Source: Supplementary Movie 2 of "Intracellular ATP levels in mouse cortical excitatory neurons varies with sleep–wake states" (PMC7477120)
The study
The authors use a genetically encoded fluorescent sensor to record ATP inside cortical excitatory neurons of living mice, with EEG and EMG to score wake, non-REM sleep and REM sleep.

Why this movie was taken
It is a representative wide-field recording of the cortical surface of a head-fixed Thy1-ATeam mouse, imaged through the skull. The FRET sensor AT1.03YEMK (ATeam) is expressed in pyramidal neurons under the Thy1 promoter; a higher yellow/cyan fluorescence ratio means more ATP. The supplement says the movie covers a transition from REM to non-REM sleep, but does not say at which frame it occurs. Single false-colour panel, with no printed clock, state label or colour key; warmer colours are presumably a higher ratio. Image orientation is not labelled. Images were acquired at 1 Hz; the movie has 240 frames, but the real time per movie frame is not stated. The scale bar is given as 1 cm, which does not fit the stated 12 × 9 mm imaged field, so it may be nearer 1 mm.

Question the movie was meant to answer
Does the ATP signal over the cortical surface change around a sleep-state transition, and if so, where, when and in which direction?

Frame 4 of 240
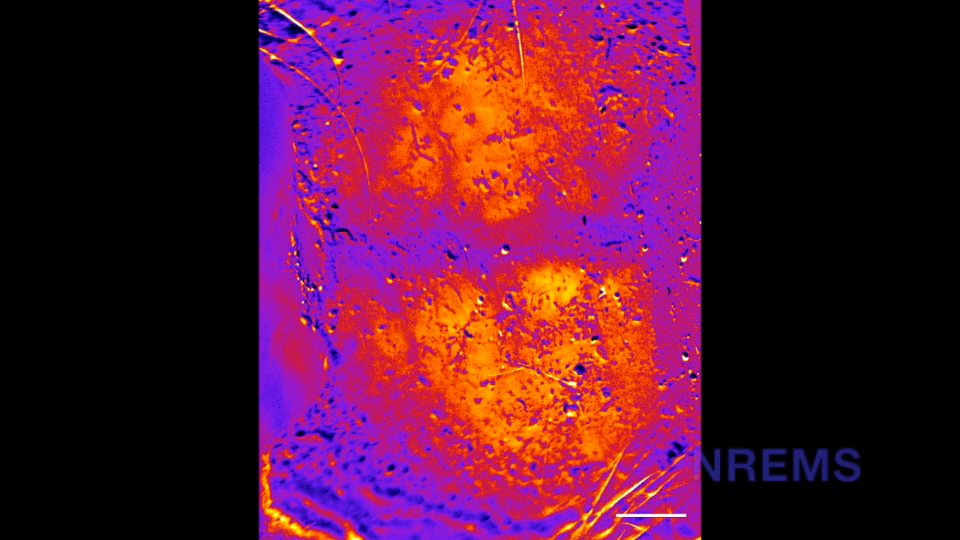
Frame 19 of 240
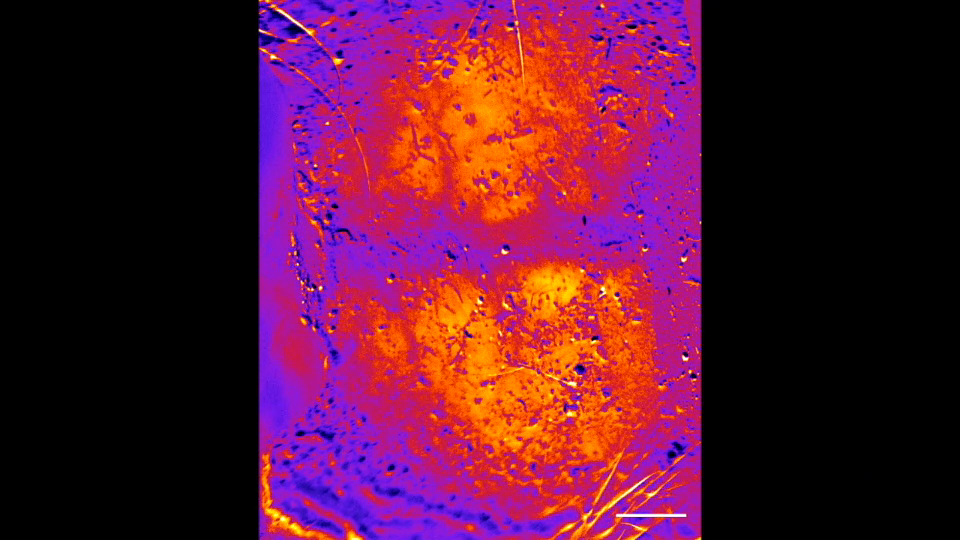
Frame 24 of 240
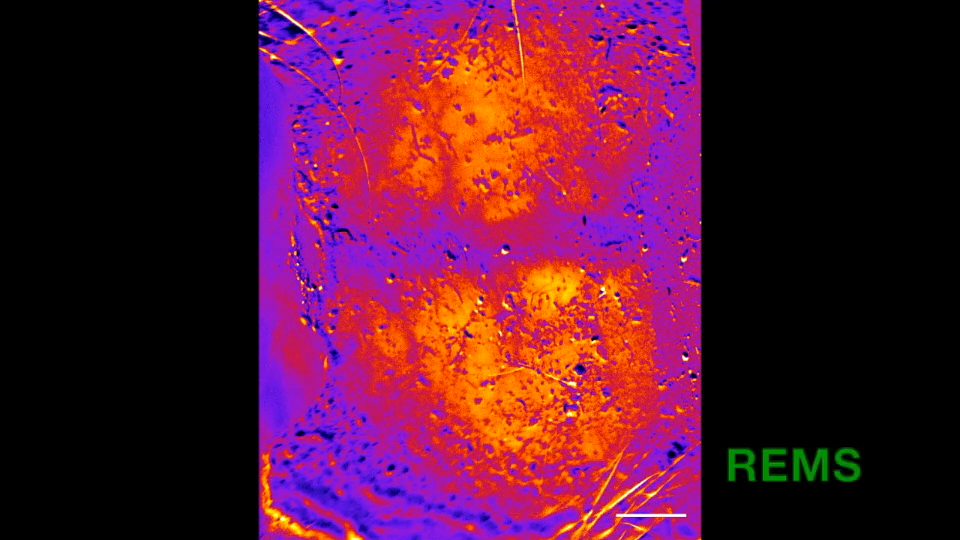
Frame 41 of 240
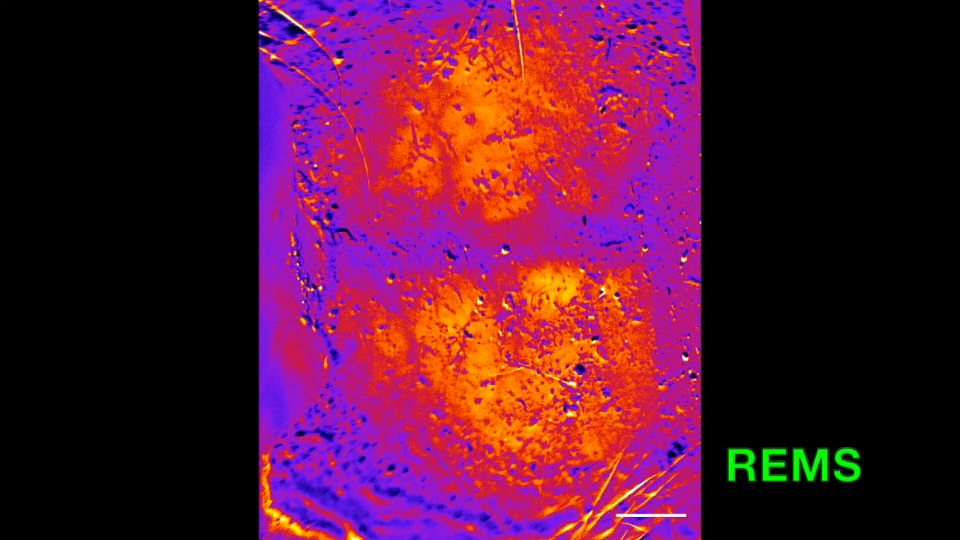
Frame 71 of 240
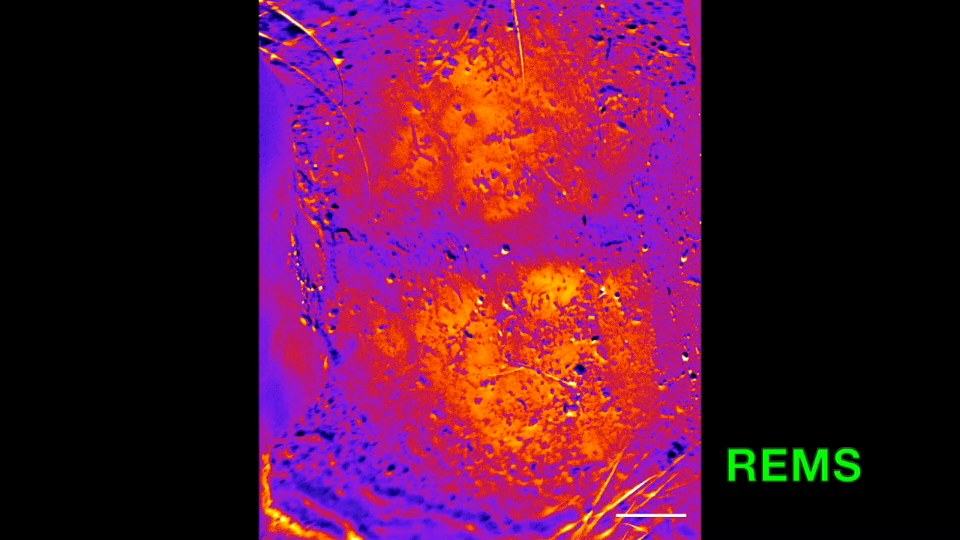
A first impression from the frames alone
The REM loss of ATP signal travels along the cortex. Seen: the bright midline patch and the broad end fall first as REMS appears, the middle follows from about frame 32, and the narrow end joins near frame 41. The broad end reaches half its fall near frame 40 and the narrow end about ten frames later, in both hemispheres. Known: in other mice blood volume at REM onset rises at the back before the front. Inference: REM may recruit the energy state of cortical areas in sequence, perhaps from retrosplenial and visual cortex, although the same vascular front acting on the ratio could imitate it. Orientation is unlabelled.

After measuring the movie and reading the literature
ATP sensor signal fell back-to-front once
In one of two usable recordings of mice entering REM sleep, the cortical ATP-sensor signal fell first at the back of both hemispheres and about 10-15 seconds later at the front, resembling a known blood-volume front, so it cannot be read as ATP alone.

The regional lag is real in the episode shown but was found in only 1 of 2 testable NREM-to-REM onsets, and its cause is untested: the movie holds an uncorrected ratio with no blood-volume or pH channel.

In Movie 2, after decoding the colours, the posterior cortex begins to lose signal at about frames 20-24 as the label turns to REMS. By frames 28-37 the most posterior columns have lost 28-44% of their eventual fall while the front has lost essentially none. Half-fall comes at frames 35-39 posteriorly and about 50 anteriorly, in both hemispheres. Synchronous nulls gave slopes from -1.2 to +2.9 frames per 100 px even with slow NREM drift retained, against -6.0 observed. Drift, brightness and colour-channel checks leave the order unchanged.

The word "travels" goes too far. The early fall occupies about the back third, the rest starts near frames 38-42, and two mixed time courses fit 6 of 7 intermediate columns slightly better than a moving front.

Movie 3 speaks against generality. All its regions reach half-fall within about three frames, and an injected gradient of the observed size was recovered, so a whole-field lag would have been detected; a narrow far-posterior one might not. Front-first recovery at REM end is clear in Movie 1 only; in Movie 2 it is within noise.

The source paper plots the lag, probably for this same episode, in Fig. 4e, yet its text says all regions changed synchronously.

The nearest known result is PMC13408869: in the same mouse line, blood volume rises from the back, starting in retrosplenial cortex, about 15 s before the front, and corrected ATP falls more posteriorly and later than blood volume. That paper warns that the uncorrected ratio can drop with pH; Supplementary Fig. 1 shows some acid sensitivity at higher ATP. Against a simple vascular account, vessel-like pixels here fall slightly less, and no earlier, than parenchyma, though this test is weak.

The likeliest account is that this episode shows the known posterior-first REM front through an ATP-sensor ratio, with blood volume and pH probably contributing. That neuronal ATP itself falls in sequence is possible but unshown. What remains new is small: one episode in which the ratio lags regionally, and one where it does not. Many corrected episodes per mouse would settle it.

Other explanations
1. Purely vascular imitation of the ratio (30%). For: published blood-volume front of the same direction and similar delay. Against: locally low, vessel-like pixels drop slightly LESS than expected (5.36 against 5.81 in Movie 2; 5.18 against 5.54 in Movie 3) with the same t50 within a frame; this is weak, as those pixels carry less sensor signal and capillary volume is unresolved. In the 2026 study, in NREM and pre-REM, blood-volume change left fYFP and dYFP overlapped, although that is not the Y/C ratio. Wild-type photometry ratio is flat (Fig. 2a) but not scored for REM.

2. pH (20%, overlapping). For: raised by reviewer 2; PMC13408869 says acid lowers Y/C; Supplementary Fig. 1 shows the ratio falling with acidity at 2-4 mM ATP. Against: the same plot is nearly flat at 7.3-8.1 and changes modestly at 1 mM. Not testable here.

3. Two components with different regional weights, not a moving front: 60% as the description of shape (6 of 7 columns).

4. A one-off: the lag is rare or depends on the episode or mouse. 40%, given 1 of 2 onsets.

5. Display, compression, drift or saturation: under 3%.

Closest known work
Nearest: PMC13408869 (opened, passages). Same: Thy1-ATeam mice, posterior-to-anterior half-change delay at REM onset, about 15 s, from retrosplenial cortex; ATP falls in REM, more in posterior areas. Differs: the mapped delay is of direct YFP (blood volume); ATP is corrected, with regional amplitudes, and its onset is timed in RSC and follows blood volume. In the passages read I found no regional ATP onset map; its figures and movies could not be viewed. Left as new: only that the uncorrected ATP ratio shows a similar lag, in one episode, and not in another.

PMC9653484 (opened, passages): occipital/retrosplenial calcium activity dominates REM and builds up in the 20 s before it; no ATP.

PMC7477120 (source, opened): plots the lag, calls it synchronous.

PMC7758068 and PMC9705305 (search abstracts only, not opened): REM blood-volume and vascular changes.

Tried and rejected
Standard ImageJ Fire table left a residual of 22, so a learned curve was used. Drift, brightness-dependent decoding, keyframe jumps and slow NREM fluctuation rejected as causes. First null removed slow NREM drift, so it was rerun with drift kept; same outcome. Constant-speed front slightly worse than a mixture. Movie 3: no gradient although power was adequate. At quarter-fall its left posterior ROI leads left anterior by 8 frames (28.5 against 36.4), but the right side does not (27.5 both) and column fractions show no posterior lead; not counted as a repeat. Later rises and falls within Movie 3 REM have no strong direction. Front-first recovery at REM end: clear in Movie 1 (+1.79; null -0.45 +/- 0.17), but in Movie 2 +0.79 lies inside the null range (-0.01 +/- 0.40, max 1.84), so 1 of 2. Vessel test inconclusive, slightly against a vascular cause.

